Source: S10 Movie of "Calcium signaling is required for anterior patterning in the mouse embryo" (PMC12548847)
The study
The authors film a genetically encoded calcium reporter in live mouse embryos from E0.5 to E5.5, and test what calcium signalling does in the migration of distal visceral endoderm cells at E5.5.

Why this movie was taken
It is part of the basic description of calcium at E5.5, in three freshly dissected, untreated GCaMP6f:mTmG embryos. At this stage the embryo is an egg cylinder: epiblast next to the more proximal extraembryonic ectoderm, both surrounded by a single layer of visceral endoderm. Each embryo has a pair of panels: left, merge; right, calcium reporter alone. Membrane-tdTomato (grey) outlines cells; GCaMP6f (labelled EGFP-GCaMP6f; purple to yellow-white with increasing signal) is brighter when cytosolic calcium rises. Confocal (LSM 880), single mid-sagittal optical section, one frame every 5 s, 0 to 595 s (about 10 min). The scale bars have no printed value; those in the paper's figures are 25 µm. No marker for distal visceral endoderm is present.

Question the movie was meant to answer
Does cytosolic calcium change over time in E5.5 embryos, and if so, in which cells and with what pattern in space and time?

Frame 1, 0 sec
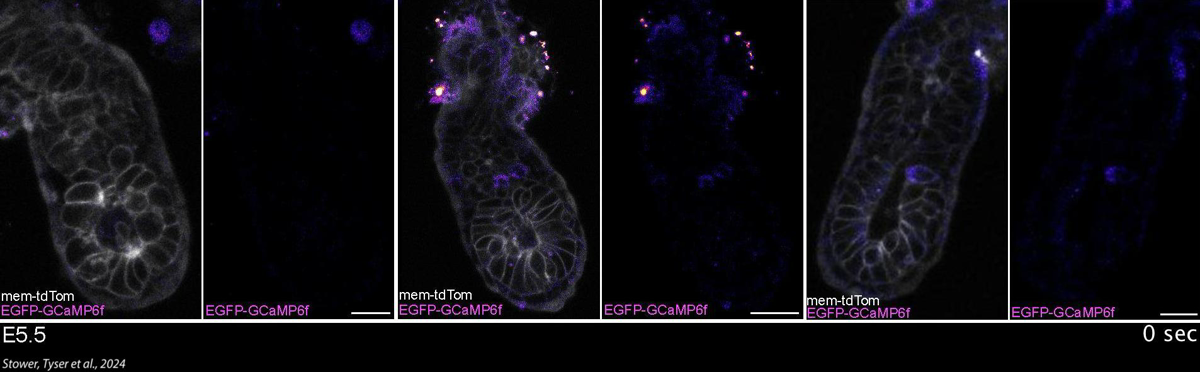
Each of these three E5.5 embryos is an egg cylinder. The epiblast, which will form the fetus, lies distally against the extraembryonic ectoderm, and a single layer of visceral endoderm wraps both. The epiblast is a polarised epithelium: in the second and third embryos its wedge-shaped cells point their apices at a central cavity, small in one and slit-like in the other. In the first, several cells are rounded, some perhaps for division, and membrane-tdTomato is concentrated where apices appear to converge.

In animal cells generally, pumps keep cytosolic calcium near 100 nM, so brief release from the endoplasmic reticulum or entry across the plasma membrane can act as a signal. GCaMP6f brightens when calcium binds its calmodulin domain, and sampling every 5 s should catch transients lasting tens of seconds. The movie asks which tissues produce them, and whether neighbours fire together.

At this instant most cells are near baseline. In the third embryo a stretch of proximal flank endoderm is clearly lit, about as brightly as one cell at the proximal end of the cavity; that cell's apex faces the cavity, so it is probably epiblast. A few cells near the epiblast–extraembryonic boundary are bright in the second embryo. The intense spots at the second embryo's proximal end are probably dissection-damaged cells or debris. One frame cannot separate a transient from steadily high calcium or reporter level.

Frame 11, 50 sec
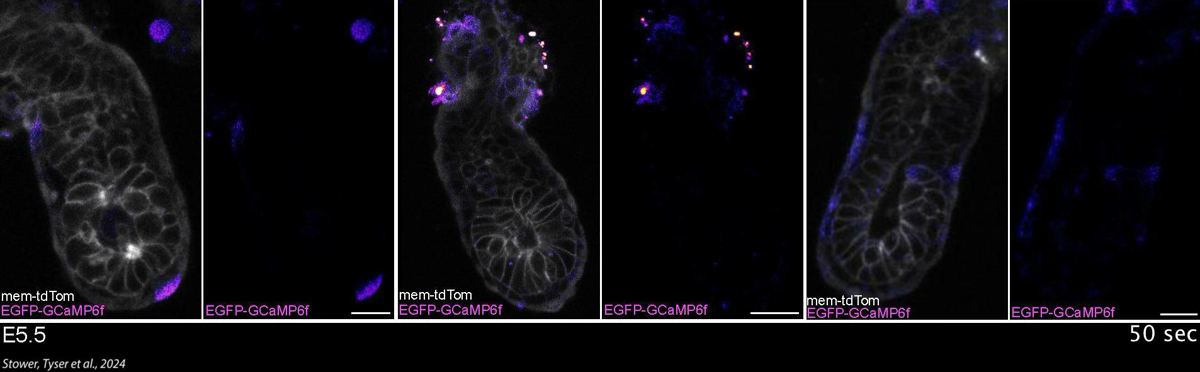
Visceral endoderm cells are producing brief, asynchronous calcium transients, while most epiblast cells stay near baseline. In the first embryo, a distal-flank endoderm cell still dark at 40 s is strongly lit by 45 s. In the third, the proximal flank stretch lit at the start is dark by 15 s, and other endoderm cells brighten and dim within roughly 10–20 s. Tissue outlines barely move and new reporter synthesis would be far slower, so cytosolic calcium itself is probably changing, perhaps by IP3-triggered release from the endoplasmic reticulum followed by pumping back.

On one flank of the third embryo, two separate endoderm patches at 40 s become a long stretch of several cells by 50 s. Calcium or IP3 may pass between neighbours through gap junctions, but independent firing, or a wave entering from outside this section, would look similar.

In the second embryo, the cells lit earlier near the epiblast–extraembryonic boundary fade; nearby cells brighten around 25 s, then go dark, so inner tissue also fires. The cell by the third embryo's cavity, probably epiblast, dims by about a third over the first 25 s and then holds a steady level, so at least part of its signal is falling calcium; the rest could be sustained calcium or high reporter level.

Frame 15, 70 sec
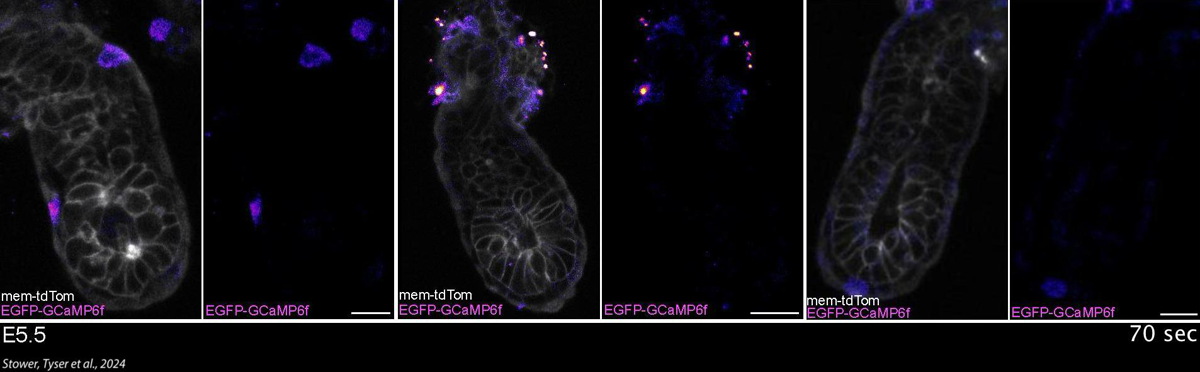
Visceral endoderm cells both fire alone and, at one site, appear to hand activity to a neighbour. In the first embryo, the distal-flank cell stays high to 55 s; by 60 s it is dark and the endoderm just proximal to it, unlit at 50 s, has brightened, nearly fading by 65 s. A new cell rising as its neighbour clears fits calcium or IP3 crossing gap junctions, although chance firing is possible. By 70 s, two distant endoderm cells are lit, one proximal and one on the opposite flank, while their neighbours stay dark. Those favour cell-autonomous release, probably from the endoplasmic reticulum, over a spreading wave, at least in this section.

In the third embryo, the long lit stretch breaks into patches before fading, so its cells recover at different times. A distal-tip cell lights by 55 s and is dimming at 70 s; no marker shows whether it is distal visceral endoderm. On the flank opposite the stretch, signal expands from 55 to 60 s, within one cell or into a neighbour, and is gone by 65 s.

The probable epiblast cell beside the cavity holds its level to 60 s and then drops sharply at 65 s, so its brightness was a calcium rise lasting at least a minute, not simply high reporter level. The second embryo's cylinder stays quiet.

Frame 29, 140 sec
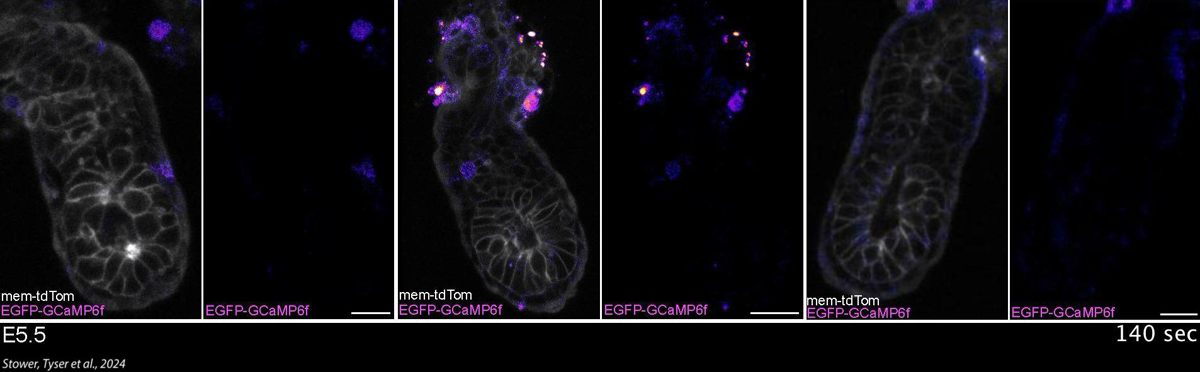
Visceral endoderm cells keep producing separate transients, and one of the strongest lasts under 10 s. In the first embryo, both cells lit at 70 s are dark by 80 s. At 90 s the cell just proximal to the flank site that lit at 70 s fills with intense signal; it is dark at 85 s and again by 95 s. Release can thus be very brief, and the 15–20 s lag after its neighbour fits a delayed trigger through gap junctions, or chance. Cells on both flanks around the epiblast light at 95 s, one again at 115 s, and another nearer the extraembryonic boundary at 140 s. In the third, a single cell beside the epiblast is lit from 75 to 85 s and dark by 95 s, its neighbours staying dim.

Duration varies: a thin endoderm stretch over the third embryo's extraembryonic ectoderm is lit from 110 to 130 s and nearly gone by 140 s. Differences in IP3 production, store release or pump activity could explain this, but the movie cannot separate them.

The second embryo's cylinder is no longer quiet. One flank endoderm cell lights at 85 s, goes dark at 90 s and lights again at 95 s; probable extraembryonic ectoderm cells follow at 110–140 s, while its epiblast stays near baseline. A proximal patch there also brightens by 140 s beside steady spots, so that region's signal is not all inert debris.

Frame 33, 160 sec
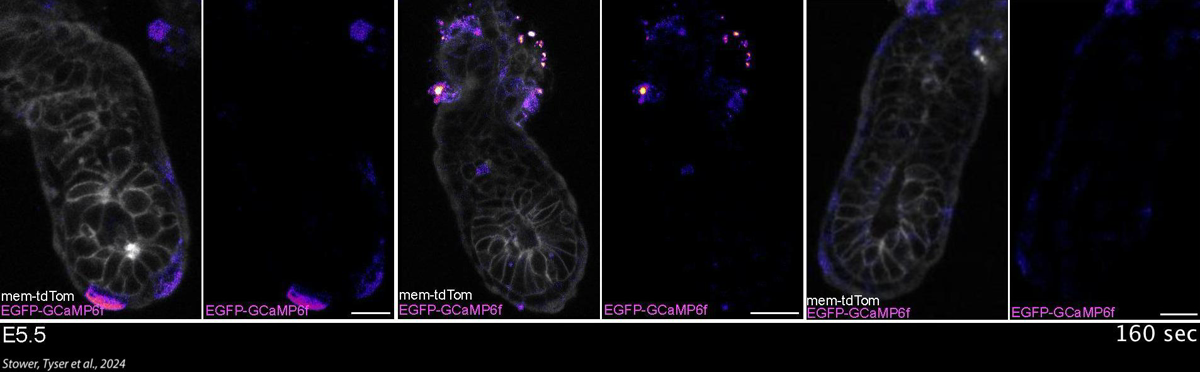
Visceral endoderm cells around the first embryo's epiblast become active in quick succession, each on its own time course. The flank cell lit at 140 s brightens distally by 145 s, as calcium spreads along one elongated cell or into a neighbour, then fades unevenly through 160 s. A distal-flank cell rises weakly at 145 s and strengthens at 155 s, when the endoderm just proximal to it also lights. These two sites lit in the same order at 45–60 s, which makes local relay through gap junctions more likely than chance. A distal-tip cell goes from dark to intensely lit between 155 and 160 s. Such fast rises and slower falls fit channel opening followed by pumping.

Seen overall, the order of separate sites runs toward the tip, but within the distal-flank pair it runs away from it, and dark endoderm separates the pair from the other sites. That argues against one wave, though a link outside this section remains possible. The tip cell lies where distal visceral endoderm forms, though its identity is unmarked.

In the third embryo, a small flank patch flashes only at 145 s, probably lasting under 10 s. In the second, the probable extraembryonic ectoderm cell fades and another nearby lights at 155 s; the epiblast stays near baseline.

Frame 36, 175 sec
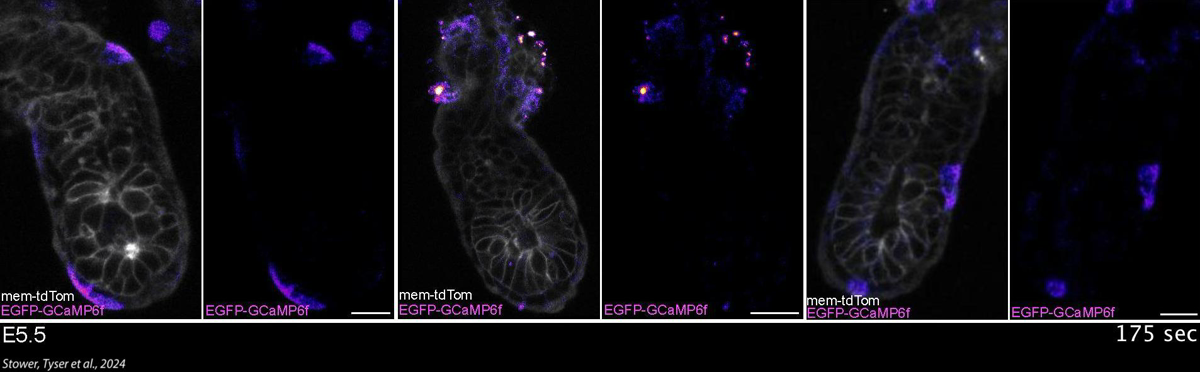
Visceral endoderm cells now fire in adjoining places, which makes local spread more plausible than before. In the first embryo, the distal-tip cell stays bright to 165 s and dims by 170 s; by 175 s, as it fades, endoderm directly beside it lights on the flank opposite the earlier distal-flank cell, itself now dark. Calcium or IP3 passing through gap junctions could trigger such a handover, but so could chance firing. Not all activity fits one travelling wave: a more proximal flank cell fires at 170 s and a distant proximal cell at 175 s, both apart from the tip.

In the third embryo, a flank cell near the epiblast–extraembryonic boundary lights at 170 s, and signal extends distally by 175 s, probably into a neighbour. Its tip region rises faintly at 165 s, then one compact cell stays lit from 170 to 175 s while its neighbours dim.

The second embryo's probable extraembryonic ectoderm cell is dark by 170 s. Epiblast cells remain near baseline in all three.

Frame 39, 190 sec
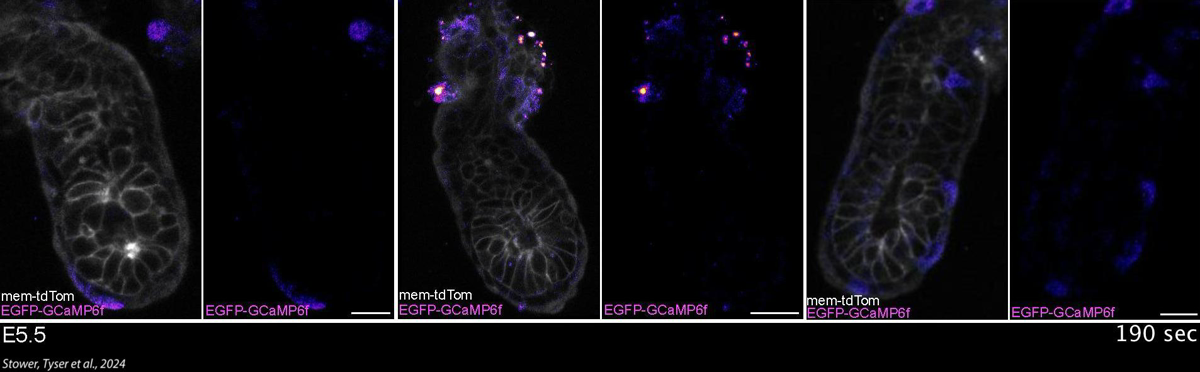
Some visceral endoderm sites now fire again soon after recovering. At the first embryo's distal tip, calcium falls to near baseline by 185 s, then rises again by 190 s, about 30 s after the earlier transient began. The adjoining flank cell outlasts that first fall, staying bright to 185 s before fading. Refilled stores or continuing IP3 production could allow a second release, although the later signal might come from an overlapping neighbour. The proximal cell fills with signal at 180 s and is dark by 190 s.

In the third embryo, both flank cells lit at 175 s drop sharply by 180 s, so recovery is not always slow. The proximal one then stays dark, while the distal one rises again from 185 s and strengthens by 190 s, so only one of the pair re-fires. A separate patch farther distally appears at 185 s and strengthens, with dim endoderm between them, which does not show continuous spread. The tip cell fades, while a probable extraembryonic ectoderm cell, faintly active before, strengthens from 185 s.

The second embryo's cylinder stays quiet, and the epiblast shows no clear transient in any of the three.

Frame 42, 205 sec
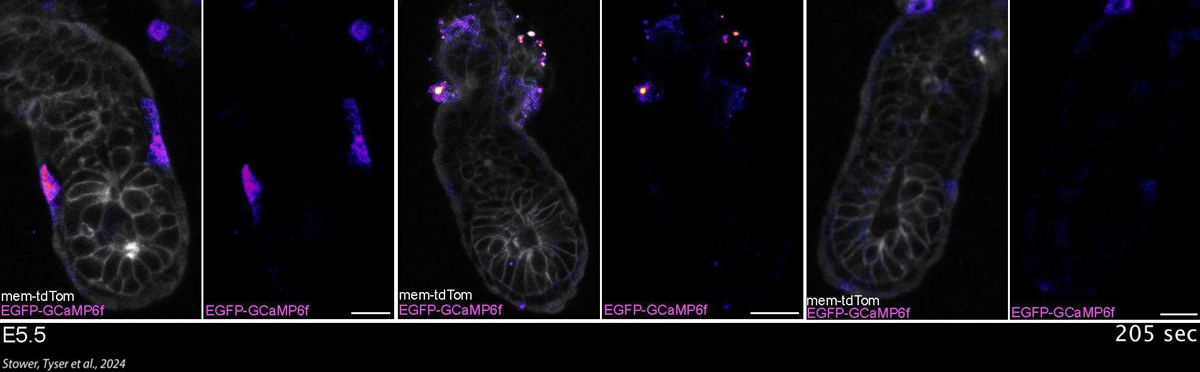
Visceral endoderm cells in the first embryo now hand activity to adjoining endoderm on both flanks, the strongest hint yet of local coupling. By 195 s, three separate sites light: one on each flank and a small proximal patch, which is nearly gone by 200 s. Both flank signals hold position to 200 s. By 205 s, the endoderm immediately distal to the site over the extraembryonic ectoderm brightens as that site dims, while on the opposite flank the strongest signal shifts proximally. A pause at the border, then a jump, fits calcium or IP3 crossing gap junctions and triggering store release in the next cell, although coincident firing remains possible. The opposite directions argue against one wave sweeping the embryo. The distal-tip transient fades unevenly, its flank end last.

In the second embryo, a flank cell near the epiblast–extraembryonic boundary flashes at 195 s and is nearly dark by 205 s. In the third, the boundary-flank cell peaks at 195 s, then fades along with its other active cells. The epiblast stays near baseline.

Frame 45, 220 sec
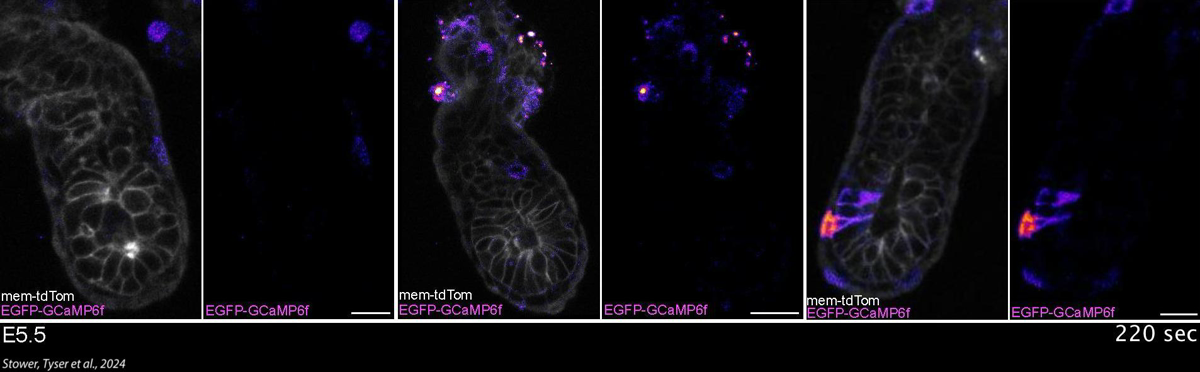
Epiblast cells in the third embryo now fire several at once, and an endoderm cell beside them fires first. On the flank opposite the fading boundary cell, a patch in the outer layer, probably one endoderm cell, lights at 215 s while the epiblast next to it is still at baseline. By 220 s the patch is larger and far brighter, and wedge-shaped epiblast cells are lit: a thin one running from the patch to the cavity, and another slightly more proximal that is much brighter at its apex than its base. The order fits calcium, IP3 or ATP passing from endoderm into epiblast, although 5 s sampling cannot prove cause. The bright apex means calcium need not rise first on the side facing the endoderm; it may spread between epiblast apices, or enter from outside this section. Signal surrounds a dark centre in one cell, as expected if GCaMP6f is largely excluded from the nucleus.

Endoderm near the distal tip there strengthens by 210 s and stays active; a separate tip patch appears at 220 s.

In the first embryo, one flank site is dark and the other faint by 220 s. In the second, a probable extraembryonic ectoderm cell lights as a ring from 215 s.

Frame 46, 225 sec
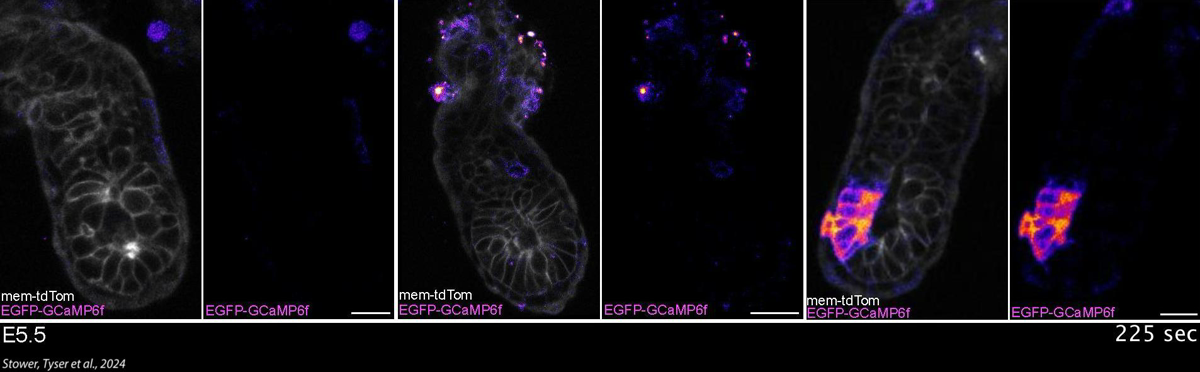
Epiblast cells in the third embryo now fire as a group, unlike the mostly single-cell transients in visceral endoderm. Within 5 s, the few lit wedges become a continuous block of several cells, bright from base to cavity, and the signal reaches farther distally. Dark centres, probably nuclei, mark individual cells inside it. Such fast recruitment fits calcium or IP3 passing through gap junctions and triggering store release in each neighbour, although a shared ATP stimulus remains possible.

Epiblast across the cavity stays dark, which gives no support to a messenger spreading through the lumen. Endoderm over the block stays dark beyond the original bright outer patch, so the spread is mainly within epiblast. Dim signal at the block's proximal and distal edges could be cells starting to rise or out-of-focus light.

The third embryo's tip endoderm is fading, so it is not joining this burst. The first embryo's flank site is fainter, and the second embryo's ring-shaped cell is still lit.

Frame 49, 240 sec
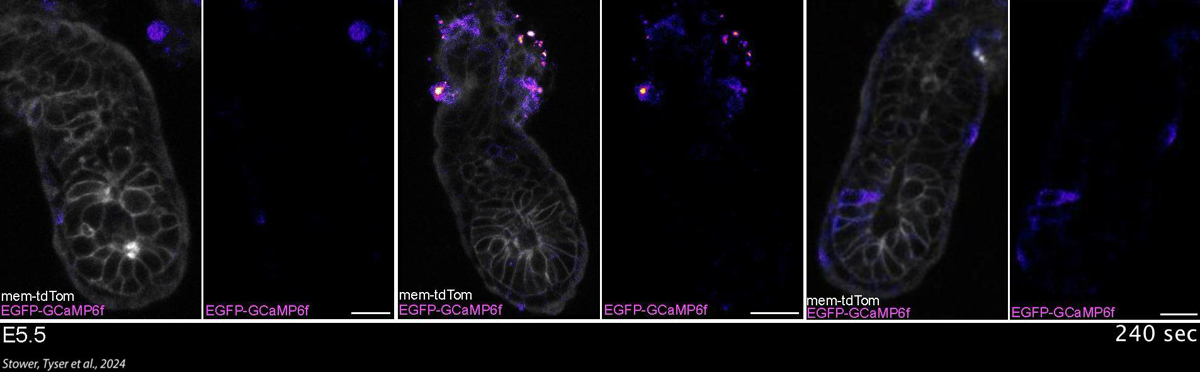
Epiblast cells in the third embryo finish their burst almost together, clearing calcium within about 20 s of the first lit wedges. By 230 s the block has widened proximally and distally, so the dim edges at 225 s were mainly cells beginning to rise. The whole block falls at 235 s and is mostly dark by 240 s. That is as expected if stores release once and pumps then recover the calcium. The late-joining edge cells fade first, while the proximal wedge, among the first to light at 220 s, is the last to clear, so recovery does not follow the order of recruitment. Perhaps edge cells received less IP3 or calcium.

The bright outer patch, probably endoderm, dims by 230 s as endoderm just distal to it begins to rise; this peaks at 235 s, then fades. That fits a local handover, although a stimulus from the epiblast is also possible. Epiblast across the cavity never joins. A separate endoderm cell on the opposite flank, over the extraembryonic ectoderm, rises from 230 s and stays lit.

The first embryo's flank site and the second's ring-shaped cell return to baseline; a small endoderm spot lights on the first embryo's other flank at 240 s.

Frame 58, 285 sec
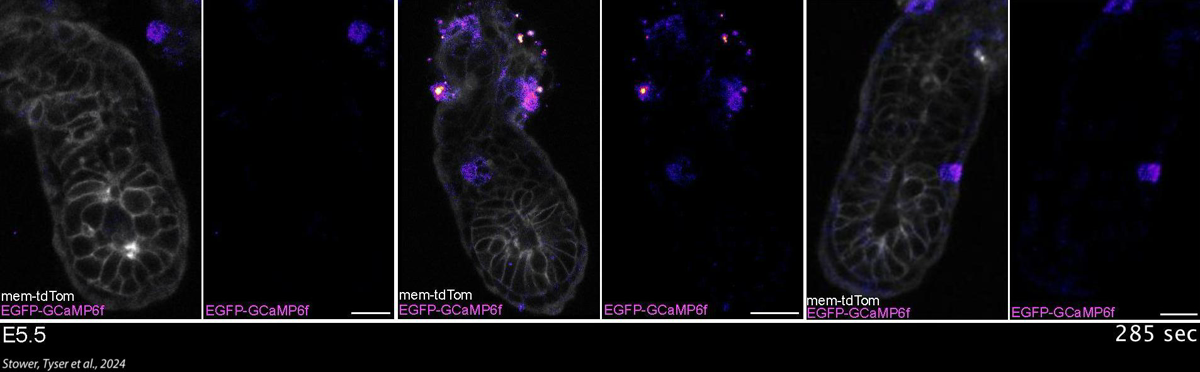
Visceral endoderm keeps firing locally, while the third embryo's epiblast stays dark after its burst. Its block is at baseline by 250 s and does not re-fire, so stores may need refilling or the trigger may have gone.

In the first embryo, flank endoderm beside the epiblast lights strongly at 245 s; activity extends distally by 255 s and strengthens towards the tip at 260 s as the original site fades. This fits gap-junction relay, here reaching the distal flank from its proximal side, but staggered independent firing is possible. It is nearly gone by 265 s.

In the third, activity over the extraembryonic ectoderm shifts proximally by 250 s, within one elongated cell or into a neighbour, then fades. Distal-flank and tip patches follow from 265 s. A compact cell near the epiblast–extraembryonic boundary jumps from dark to bright between 280 and 285 s; its inward breadth leaves its layer uncertain.

In the second, probable extraembryonic ectoderm activity begins faintly at 255 s, occupies adjoining cells by 265 s and becomes a rounded signal in a neighbouring position by 280 s. A proximal patch surges, then falls by 285 s, supporting living, active cells there.

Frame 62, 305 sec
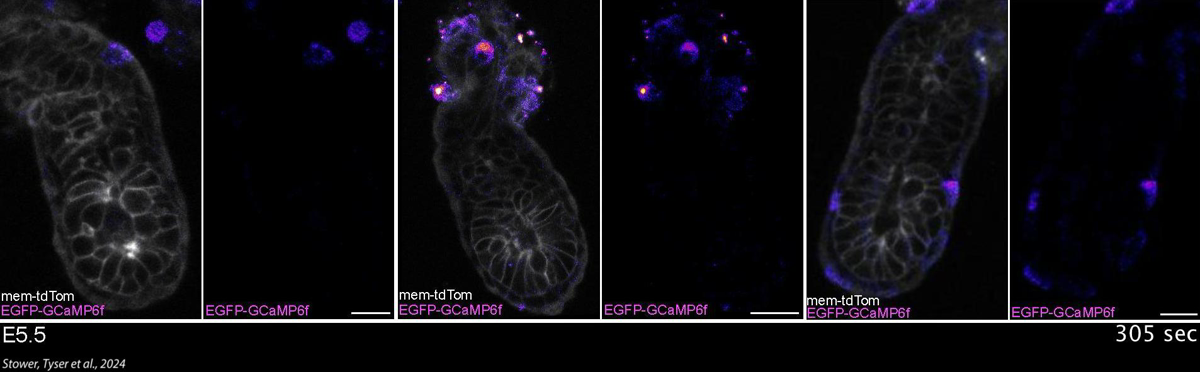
Visceral endoderm cells in the third embryo pass activity along both flanks, in one place after a long pause. The compact boundary cell loses most of its signal by 290 s and stays weakly lit; the tapered cell just distal to it is still nearly dark at 300 s, then fires strongly at 305 s. The same two cells lit in this order, only 5 s apart, at 170–175 s. Calcium or IP3 crossing gap junctions slowly could bring the second cell to its release threshold, although independent firing would also fit. The second cell tapers along the outer layer, which favours endoderm.

On the opposite flank, distal endoderm lights at 290 s and its arc lengthens by 295 s. The flank part then fades while activity persists nearer the tip, as expected if a relay's first cells recover first, though staggered independent firing remains possible. A separate, more proximal patch strengthens by 305 s. Another distal-flank patch, layer uncertain, appears at 300 s and fades.

In the first embryo, proximal endoderm lights as an outer sliver at 295 s, fills by 300 s and dims by 305 s, suggesting calcium spreading within one cell. In the second, the rounded signal decays over about 15 s, while a proximal cell abruptly fires at 305 s.

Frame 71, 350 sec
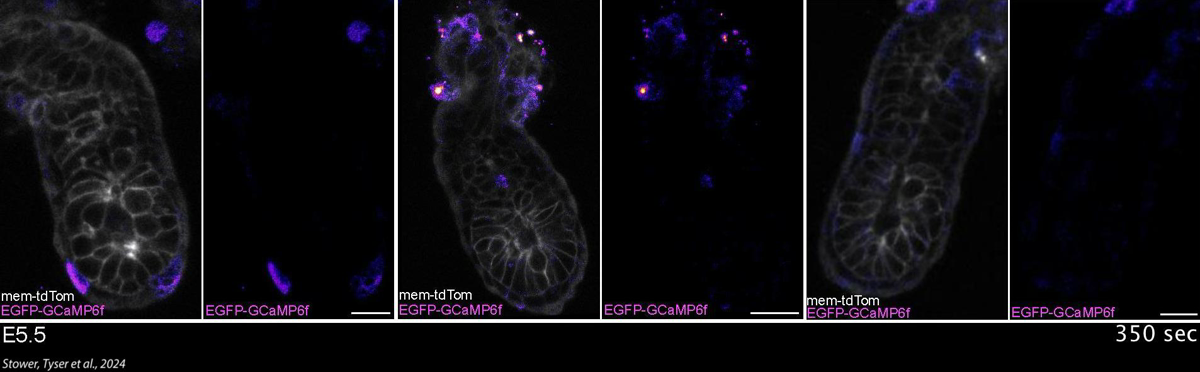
Visceral endoderm cells pass through a brief lull and then fire at new sites, so activity comes in scattered local episodes with no steady rhythm. Earlier endoderm transients have nearly all cleared from the first and third cylinders by 320 s, including the third embryo's boundary pair.

In the first embryo, an elongated endoderm cell over the extraembryonic ectoderm is lit at 330 s and fades along its whole length by 340 s, as expected if pumps recover calcium throughout the cell. A distal-flank cell lights at 345 s, and by 350 s the endoderm just proximal to it is lit too, showing a dark centre, probably its nucleus; the pair fired in this order at 45–60 and 145–155 s, so repeated relay is likely. By 350 s the opposite distal flank is also lit while the tip between them stays dark. Chance firing or a link outside this section could explain that.

In the third, a proximal flank patch at 330 s stays separate from a site near the epiblast–extraembryonic boundary that fills at 335 s. From there activity moves proximally, covering two adjoining stretches at 340 s and only the proximal one by 345 s, a short front with recovery behind it. In the second, a probable extraembryonic ectoderm cell lights by 350 s. No epiblast burst recurs.

